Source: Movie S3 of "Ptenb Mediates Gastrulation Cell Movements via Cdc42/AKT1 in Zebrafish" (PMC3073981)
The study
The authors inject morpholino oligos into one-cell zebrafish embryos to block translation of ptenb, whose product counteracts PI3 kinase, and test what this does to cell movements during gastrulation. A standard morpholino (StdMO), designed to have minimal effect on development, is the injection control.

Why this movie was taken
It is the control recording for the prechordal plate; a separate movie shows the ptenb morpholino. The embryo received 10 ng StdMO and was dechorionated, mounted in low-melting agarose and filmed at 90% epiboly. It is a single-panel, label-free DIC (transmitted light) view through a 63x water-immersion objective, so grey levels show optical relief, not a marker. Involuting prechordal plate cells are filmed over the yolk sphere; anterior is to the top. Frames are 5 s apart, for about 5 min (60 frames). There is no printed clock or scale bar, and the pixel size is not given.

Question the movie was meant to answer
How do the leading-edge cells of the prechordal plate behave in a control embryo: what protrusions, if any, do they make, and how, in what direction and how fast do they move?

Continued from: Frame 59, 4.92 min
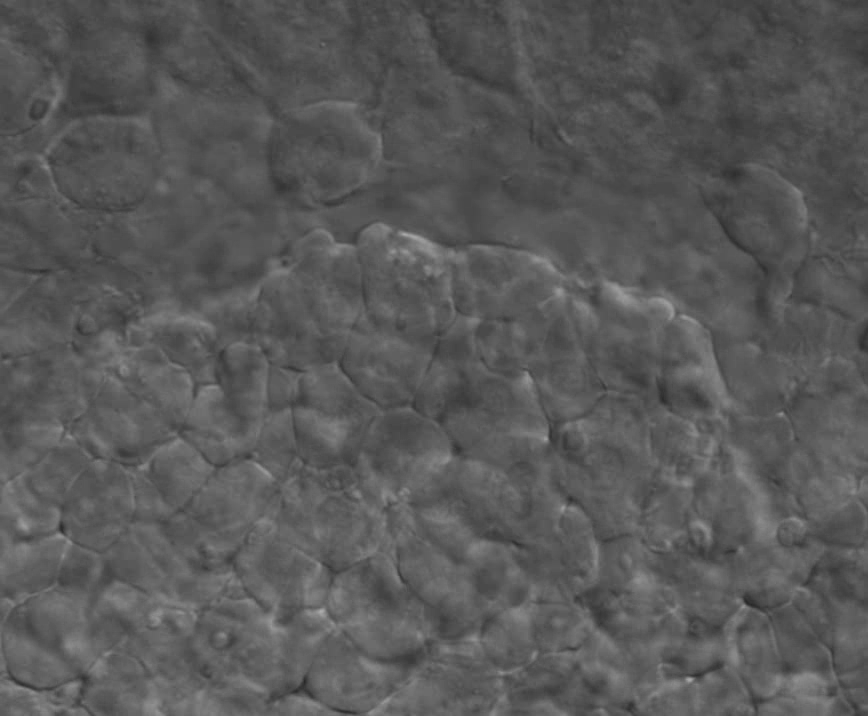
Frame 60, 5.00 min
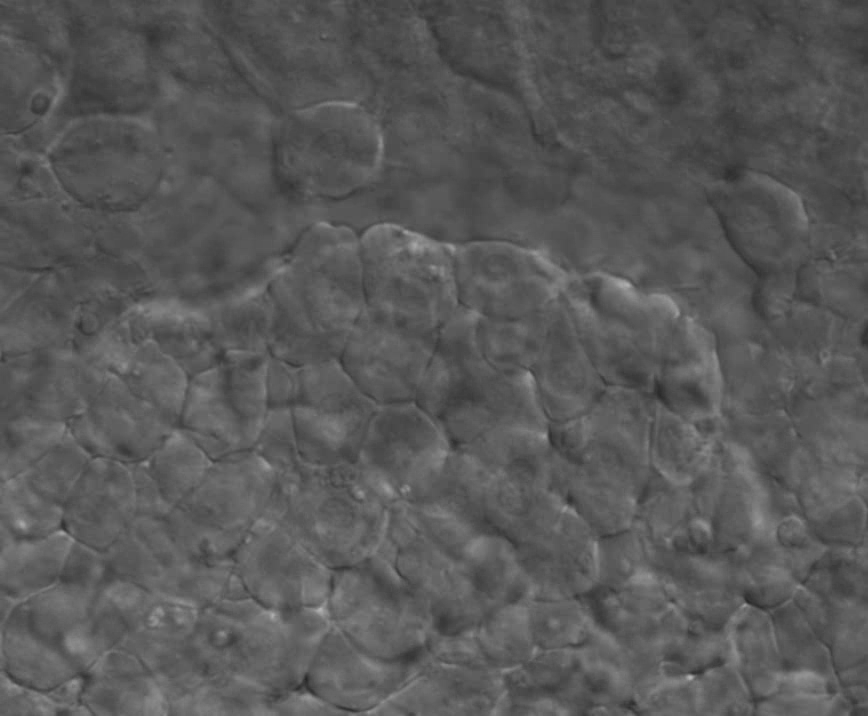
The front cells inflate again. In this last step, the small knob beside the apex, on the lead cell's side, gives way to a broader, two-lobed front that fills the step next to it. The knob on the apical cell's corner also widens into a smooth cap, with granules still behind it. The step probably spans about 10 s rather than 5 s, because the whole tissue shifts about twice as far as in a usual step. Widening at the base this quickly still fits pressure-driven bleb growth, probably as membrane peels farther from the cortex. On the shoulder facing the isolated cell, the bulges that had begun to swell are now two clear domes, and a fine, straight process lies almost sideways beside them, so blebs and a thin protrusion coexist there.

Nuclei become visible in several front cells and deeper borders change together, so a focus shift probably exaggerates the swelling. The narrow cell behind the margin now looks broad, which weakens my suggestion that it was wedging forward.

The lead cell stays rounded, and the apex advances no more than the rest of the tissue.

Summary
The prechordal plate moves as a cohesive group while its front cells repeatedly remodel their margins. Probable blebs swell within about 5–10 s as smooth, clear domes (0.25, 1.10–1.36, 2.46, 4.07, 4.32–4.41 and 4.92–5.00 min). Most then crumple over about 10–30 s (0.51–0.59, 1.44–1.69, 2.71–3.14, 4.41–4.66 min), as expected if pressure lifts membrane from the cortex and rebuilt actomyosin pulls it in. Fine, probably actin-based processes appear between and beside these blebs, including a spike from about 1.0 min that is still recognisable at 2.97 min and a long oblique process at 2.5–3.3 min. Neighbouring cells run out of phase.

The plate's front changes from a point at 0.00 min to a broad arc by 3.98 min. Its apex moves about one cell diameter anteriorly in 5 min. Cells deep in the plate move nearly as far, so the group moves as a block; tissue ahead and to the sides shifts the same way by about a third to a half as much, so true advance is probably smaller. The lead cell moves slightly further. Thin strands join it to the plate until about 3.1–3.2 min and then fray, and it is round by 5.00 min. The marginal cells stay packed throughout.

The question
The movie answers this partly. Protrusion is clear: control leading-edge cells make both bleb-like domes (1.36, 2.46, 4.41, 5.00 min) and fine processes (1.10–2.12, 2.97, 3.64–3.90 min). This agrees with the blebs and filopodia described in wild-type prechordal plate leading cells (PMC2994655). Most point anterior or obliquely forward, with sideways exceptions at 1.69 and 5.00 min. Direction is fairly clear: the group moves anteriorly and together. Speed is only roughly answered: about 0.2 cell diameter per minute across the field, and about 0.10–0.14 relative to the surrounding tissue. Blebs and caps make the margin jump by up to a quarter of a cell diameter without the cell bodies following. Without a scale I cannot give µm/min; in another study the front of control plates advanced 2.3 µm/min (PMC4339552). A control alone cannot show what Ptenb does.

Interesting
1. The lead cell separates from the plate while thin strands still link them. They appear between it and the plate's front cells from about 1.95 min, lengthen as the gap opens and fray after about 3.2 min. This might be a plate cell breaking adhesion under tension, or a cell that was only touching the plate. The strands and gap are clear; the break is less certain, because a tether could lie out of focus. Membrane and E-cadherin labelling in 3D, with a lineage reporter such as gsc:GFP, would test this.

2. The isolated cell moves sideways by about one cell diameter, as far as the plate's apex moves but in another direction, and falls behind the anterior shift of the tissue around it. Its processes lie on the side toward which it moves, and its body follows them, so they probably lead. It may be a different cell type, or a cell without the plate's directional cues. The displacement is clear, its cause a guess. Longer 3D tracking with actin and lineage reporters, and laser cutting of the process, would test it.

3. Blebs recur at the same margin, with fine processes before, during or after them: a spike precedes the dome at 0.25 min, and a process stands where a dome swells at 4.32 min. Weak membrane–cortex sites may favour both, or cortex rebuilding may seed actin protrusions. The recurrence is fairly sure, the link speculative. In prechordal plate cells, weaker membrane–cortex attachment increases the share of blebs and lowers directional persistence (PMC2994655). Imaging actin and myosin with mild blebbistatin treatment or activated Ezrin would test the link here.

